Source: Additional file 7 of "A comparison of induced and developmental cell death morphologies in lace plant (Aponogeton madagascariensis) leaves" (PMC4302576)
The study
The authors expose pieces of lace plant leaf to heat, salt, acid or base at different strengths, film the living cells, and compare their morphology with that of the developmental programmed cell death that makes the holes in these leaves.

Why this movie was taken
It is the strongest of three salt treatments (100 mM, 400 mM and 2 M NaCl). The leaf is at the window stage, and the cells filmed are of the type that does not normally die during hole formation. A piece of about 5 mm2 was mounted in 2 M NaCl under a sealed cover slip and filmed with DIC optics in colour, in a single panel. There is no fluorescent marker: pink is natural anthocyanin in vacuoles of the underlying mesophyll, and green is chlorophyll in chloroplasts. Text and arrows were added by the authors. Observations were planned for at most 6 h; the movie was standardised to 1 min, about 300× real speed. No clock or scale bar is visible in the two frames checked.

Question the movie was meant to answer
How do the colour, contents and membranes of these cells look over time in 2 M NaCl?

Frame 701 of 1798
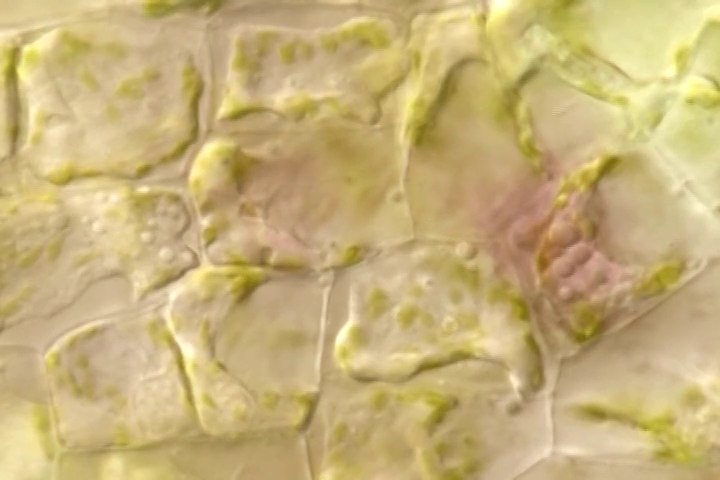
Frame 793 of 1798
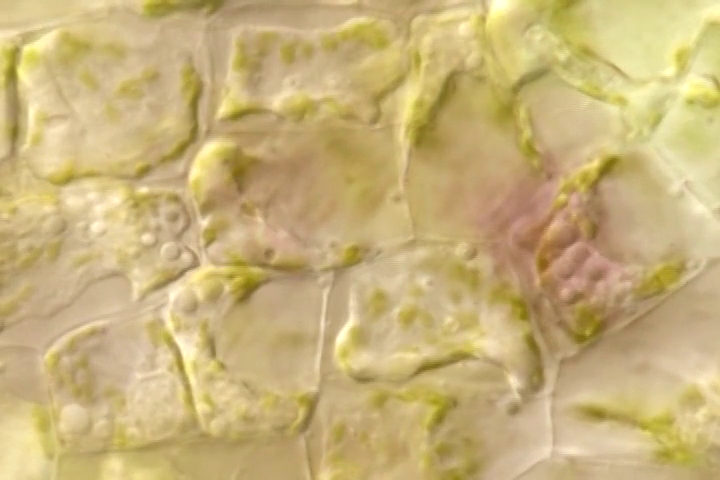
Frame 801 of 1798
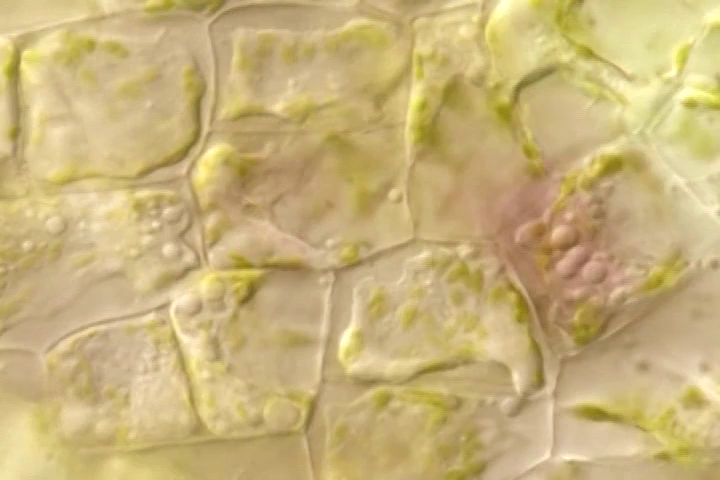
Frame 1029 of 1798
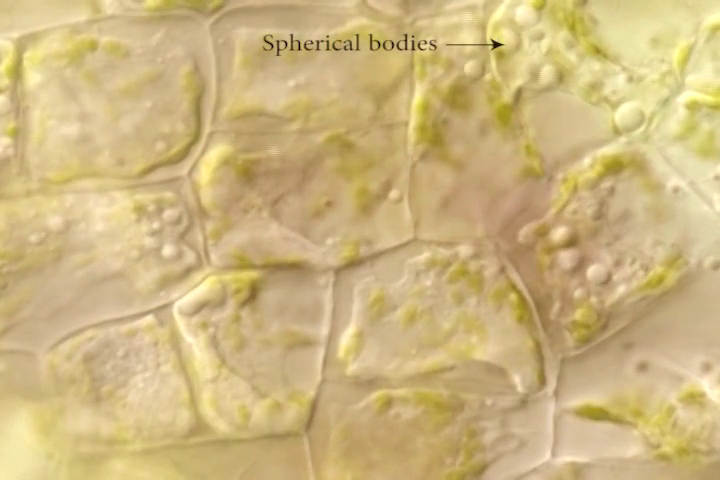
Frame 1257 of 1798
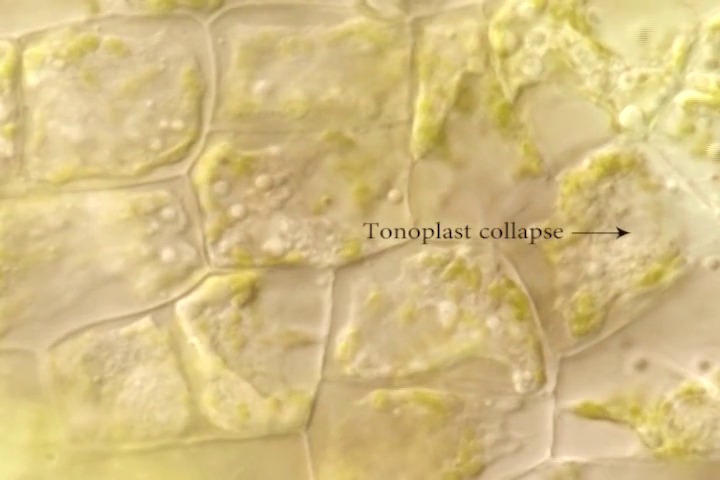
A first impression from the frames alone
Adjacent spheres in one cell lose their pink tint at different times. Seen: at 565-793 the spheres are about as pink as their surroundings. At 873-975 the sphere nearest the lower-right wall is nearly colourless while the middle sphere beside it stays pink; the upper one looks tan, probably through overlapping chloroplasts. By 1027-1029 the middle sphere has paled too. I earlier read them as clear bodies losing a tinted background, but two touching spheres over nearly the same background should then pale together. Inference: some spheres may be sealed vacuole fragments that hold anthocyanin and leak one by one. Uneven pigment beneath, or different sphere depths, could also do this.

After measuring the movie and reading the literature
One sphere pales before its neighbours
In one dying, salt-treated lace plant cell, one of four pink-looking spheres clearly lost its colour before the pink around it, about a quarter of an hour ahead of its neighbour, and the cause could not be tested.

What is missing comes first. Whether these spheres hold pigment, and whether a membrane seals them, needs depth-resolved imaging with a tonoplast marker. A single-plane colour movie cannot supply it. Only timing could be tested, and it favours independent colour loss clearly in 1 of 4 spheres, in 1 cell.

In strong salt these cells plasmolyse and, late in dying, fill with spheres a few micrometres across. In the right-hand cell they arise in a pink, sharply bounded area. I compared four spheres with their rings from frame 799.

The lower-right sphere (L) began as pink as its surroundings (ln R/G 0.250). By 940 it was at 0.171, below all four neighbouring sectors (0.207-0.265). It reached half-loss at 895, against 973 for its ring, 988 for the middle sphere (M) and 949-1015 for 65 sphere-free discs. The L-M gap is about 15 minutes at 300x. The observation is therefore confirmed for this pair.

Other measurements narrow it. M and the upper sphere (U) reached half-loss with their rings (988/973, 964/970), though they ended with less of their tint than the rings did. The small sphere was only marginally early and was pale from the start. In the chroma measure L's lead is smaller and later, U has none at 925, and M lags. L's sharpest drop is step-like in compressed video, and L shifts a few pixels as it pales. The focus jump came earlier, and M brightened without paling, so focus or brightness alone is unlikely.

The reader's argument is partly right. L and M do not share one background, since L's west side is pinker than its east, and M is the product of two fusing spheres.

A pigmented vacuole fragment losing its colour would explain L. A clear droplet rounding up or moving into a thin pink layer would explain it almost as well, and no resolved sphere is clearly pinker than its surroundings. I cannot tell these apart, nor leakage from decolourisation.

It could not be repeated. The second pink cell forms spheres once its colour is nearly gone, and none of five other movies showed comparable spheres in the frames sampled.

The paper reports that the bodies merge and shrink and calls their composition unknown; Fig. 3E,F shows only the start and end. The nearest paper opened, on maize anthocyanin vacuoles fusing under light, is a different setting. What is left is one sphere in one cell: a lead, not a finding about these bodies in general.

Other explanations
1. Clear droplet changing depth or thickness (about 37%). A pigment-free sphere rounds up or moves in depth and displaces a thin pink layer. For: L shifts 4-5 px and its contrast rises from 800 on; S is pale from the start (0.201 against 0.259); no sphere is clearly pinker than its ring; clear structures occur within maize anthocyanin bodies (PMC1177971). Against: fixed geometry would keep a constant fraction of the background tint, and L's falls sharply; so geometry must change. Not testable without z-stacks; L's edge radius was too noisy (8-14 px) to test swelling.

2. Uneven fading background, including lensing (about 18%). For: M and U half-loss matches their rings; the pink is weaker on the east, near L. Against: L is below every ring sector at 940 and outside all 65 control discs. This accounts well for the timing of M and U, less well for L.

3. Camera, focus or codec artefact (about 7%). For: focus jump at 799; step-like drop at 883-886; smaller lead in Cr. Against: no global colour step there; M does not step then; the difference lasts over 80 frames; saturation at most 0.4% of red pixels in the crop.

4. pH decolourisation in a sealed sphere: a variant of the best explanation, inseparable from leakage.

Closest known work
Nearest opened: PMC1177971 (passages). Maize anthocyanin vacuoles and inclusions fuse and release pigment into sap under light, with clear spherical structures within pigmented bodies. Same: pigmented compartments and clear spheres in one cell. Different: light rather than lethal salt, and pigment spreading as compartments coalesce. What is left as new: one sphere paling ahead of its neighbour and surroundings in a salt-killed cell.
- PMC4302576 (source, opened in passages): same spheres, merging and shrinkage reported; tint and order of paling not found.
- PMC5387179 (opened in passages): membrane-bound anthocyanin bodies versus AVIs, colourless forms and salt effects; no compartment-by-compartment loss in dying cells in what I read.
- PMC3466136 (opened in passages): developmental death in lace plant begins with anthocyanin loss; no per-vesicle tint in what I read.
- PMC4844282 (opened in passages): plasmolysis; no match found.
- PMC4411111, PMC8066712, PMC6963288: search results only.
- Memory lead, unchecked: classical plasmolysis work (de Vries, 1880s) on coloured vacuoles outliving the protoplast and losing dye individually. If confirmed it would make this a known kind.

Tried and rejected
- Raw ln(R/G) alone: biased by DIC bright and dark flanks; Cr, each site's own late baseline and red contrast were added. Cr shrinks L's lead and removes U's and M's.
- Whole-ring background: hides the west-east gradient, so four sectors were used.
- 'Each sphere on its own schedule': not supported; M and U reach half-loss with their rings.
- Second pink cell: spheres form after the tint has nearly gone.
- 30 mM NaOH vesicles: large, thin-walled, no separate tint by eye, not measured.
- Edge radius of L: too noisy (8-14 px) to test swelling.
- Before the 799 refocus: L not resolved; M1, M2 and U match their rings within about 0.03 from about 700.

